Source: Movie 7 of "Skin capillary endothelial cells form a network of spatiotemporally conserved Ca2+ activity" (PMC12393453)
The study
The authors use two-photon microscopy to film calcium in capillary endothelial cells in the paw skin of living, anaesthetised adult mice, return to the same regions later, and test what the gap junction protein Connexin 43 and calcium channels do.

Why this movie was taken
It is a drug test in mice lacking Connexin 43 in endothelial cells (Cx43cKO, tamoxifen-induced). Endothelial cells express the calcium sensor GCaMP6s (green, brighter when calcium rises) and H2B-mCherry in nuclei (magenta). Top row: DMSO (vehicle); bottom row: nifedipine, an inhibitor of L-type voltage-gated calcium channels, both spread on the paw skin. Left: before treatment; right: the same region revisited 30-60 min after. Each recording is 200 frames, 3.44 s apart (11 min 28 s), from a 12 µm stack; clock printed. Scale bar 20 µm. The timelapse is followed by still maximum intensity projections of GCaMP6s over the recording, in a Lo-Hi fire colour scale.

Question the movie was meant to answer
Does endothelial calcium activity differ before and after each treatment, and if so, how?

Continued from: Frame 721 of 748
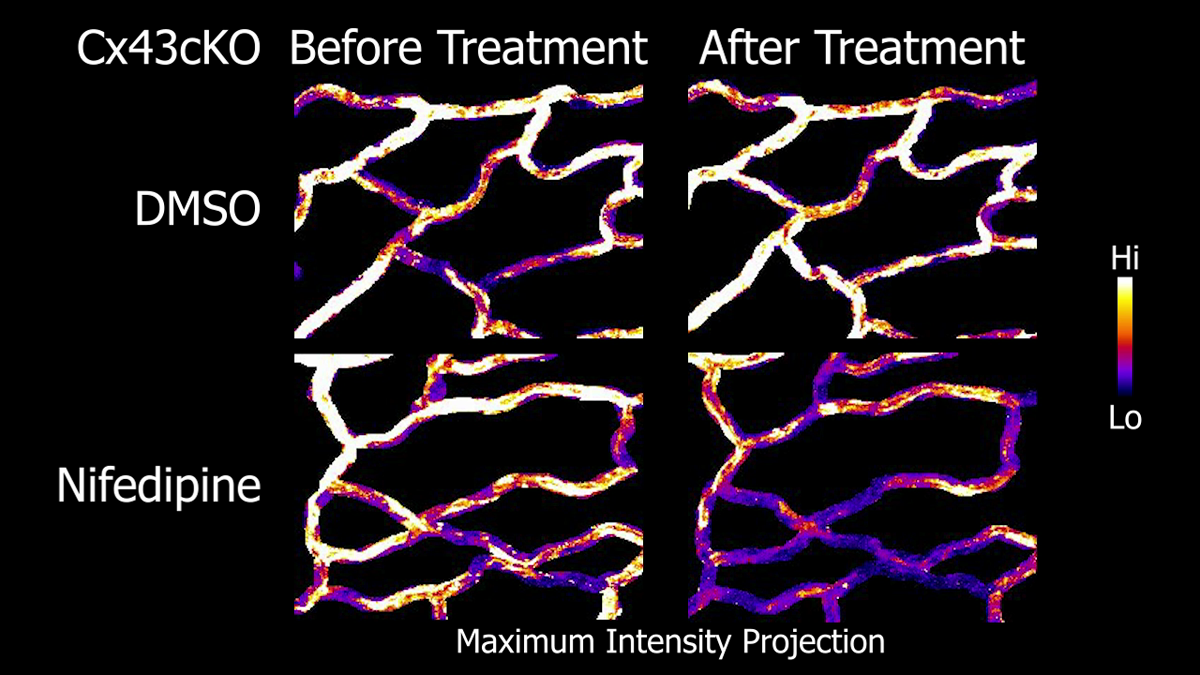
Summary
Skin capillary endothelial cells lacking Cx43 raise and clear cytosolic calcium largely on individual schedules, probably by balancing membrane entry and ER release against pumps. Before both treatments, GCaMP6s showed two modes: elevations lasting minutes, such as the lower-left capillary in the DMSO region, and brief transients, such as flashes at 01:05-01:53 in the nifedipine region. Some cells fired in bouts, including the thin connecting capillary before DMSO (02:52-06:08).

After DMSO, both modes continued. One cell fired fully at 04:14 and 04:55 with a small rise between, the lower-left capillary stayed high, and endothelium below the crossing became strongly active by 09:13.

After nifedipine, the same network kept its structure but was dim from 00:00 onward, and almost no stretch stayed continuously high. Transients nevertheless recurred throughout: the left part of the upper capillary (00:27), right-hand lower loop (02:21), left capillary (from 03:12, and repeatedly later), a bout at the side-branch junction (06:04-07:40), the right part of the upper capillary (08:39) and the left branch point (from 09:13). H2B-mCherry nuclei were also about 30% dimmer in this session, so part of the dimming is probably weaker detection. The last recorded activity is at 11:21; the 11:24 image repeats earlier ones, and the peak maps then summarise the recordings.

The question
Yes, for these regions, with a caution. Nifedipine was followed by lower, less sustained calcium activity, while DMSO was followed by redistribution, with some stretches more active and others less, and no general loss. Positions staying near the bright end almost throughout fell from about 13% to under 1% after nifedipine; with the signal scaled up by 1.5 to offset dimmer imaging, they would still be only about 3%. By contrast, the share of time spent at least half again above each stretch's own floor was similar, about 18% before and 16% after, although clipped peaks before the drug blur that comparison. The loss of sustained high calcium is therefore better supported than a loss of transients. The size of the fall is uncertain: nuclear mCherry fell about 15% in the right half, where GCaMP6s fell about 30%, but on the left the two fell about equally. The 00:00, 03:57 and 09:13 frames show the contrast live; the frame 721 peak map shows it over the whole recording, although its scale saturates. In the study's parallel recording of Cx43-retaining mice, nifedipine was not followed by any fall, which supports a link to Cx43 loss. With one region per condition, and possible action through contractile cells and flow, the movie cannot establish mechanism.

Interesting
1. High calcium often fills a capillary segment and stops near a junction; the lower-left DMSO capillary stays high in both sessions. Cells may share local flow or non-Cx43 coupling. The pattern is fairly clear, but its cause is uncertain and sensor level could contribute. Test by tracking red-cell speed alongside a ratiometric sensor, then altering flow.

2. The same few sites fire again and again under nifedipine: the side-branch junction at about 00:37, 03:40, 05:02, 06:04-07:40 and 10:57, and the left capillary in at least four bouts. These cells may use ER release or other entry channels, or be incompletely blocked. I am confident activity persists and recurs at these sites, less so about its source. Test with IP3-receptor, Orai or TRPV4 inhibition added to nifedipine, checking drug delivery.

3. The thin connecting capillary fires in bouts, with spikes roughly 30 to 60 seconds apart and no fixed rhythm, without neighbours visibly following. This could be a cell-intrinsic release-refilling cycle. I am fairly sure of the repetition and unsure of the cycle. Test with faster imaging, single-cell labelling and store-refilling blockade.

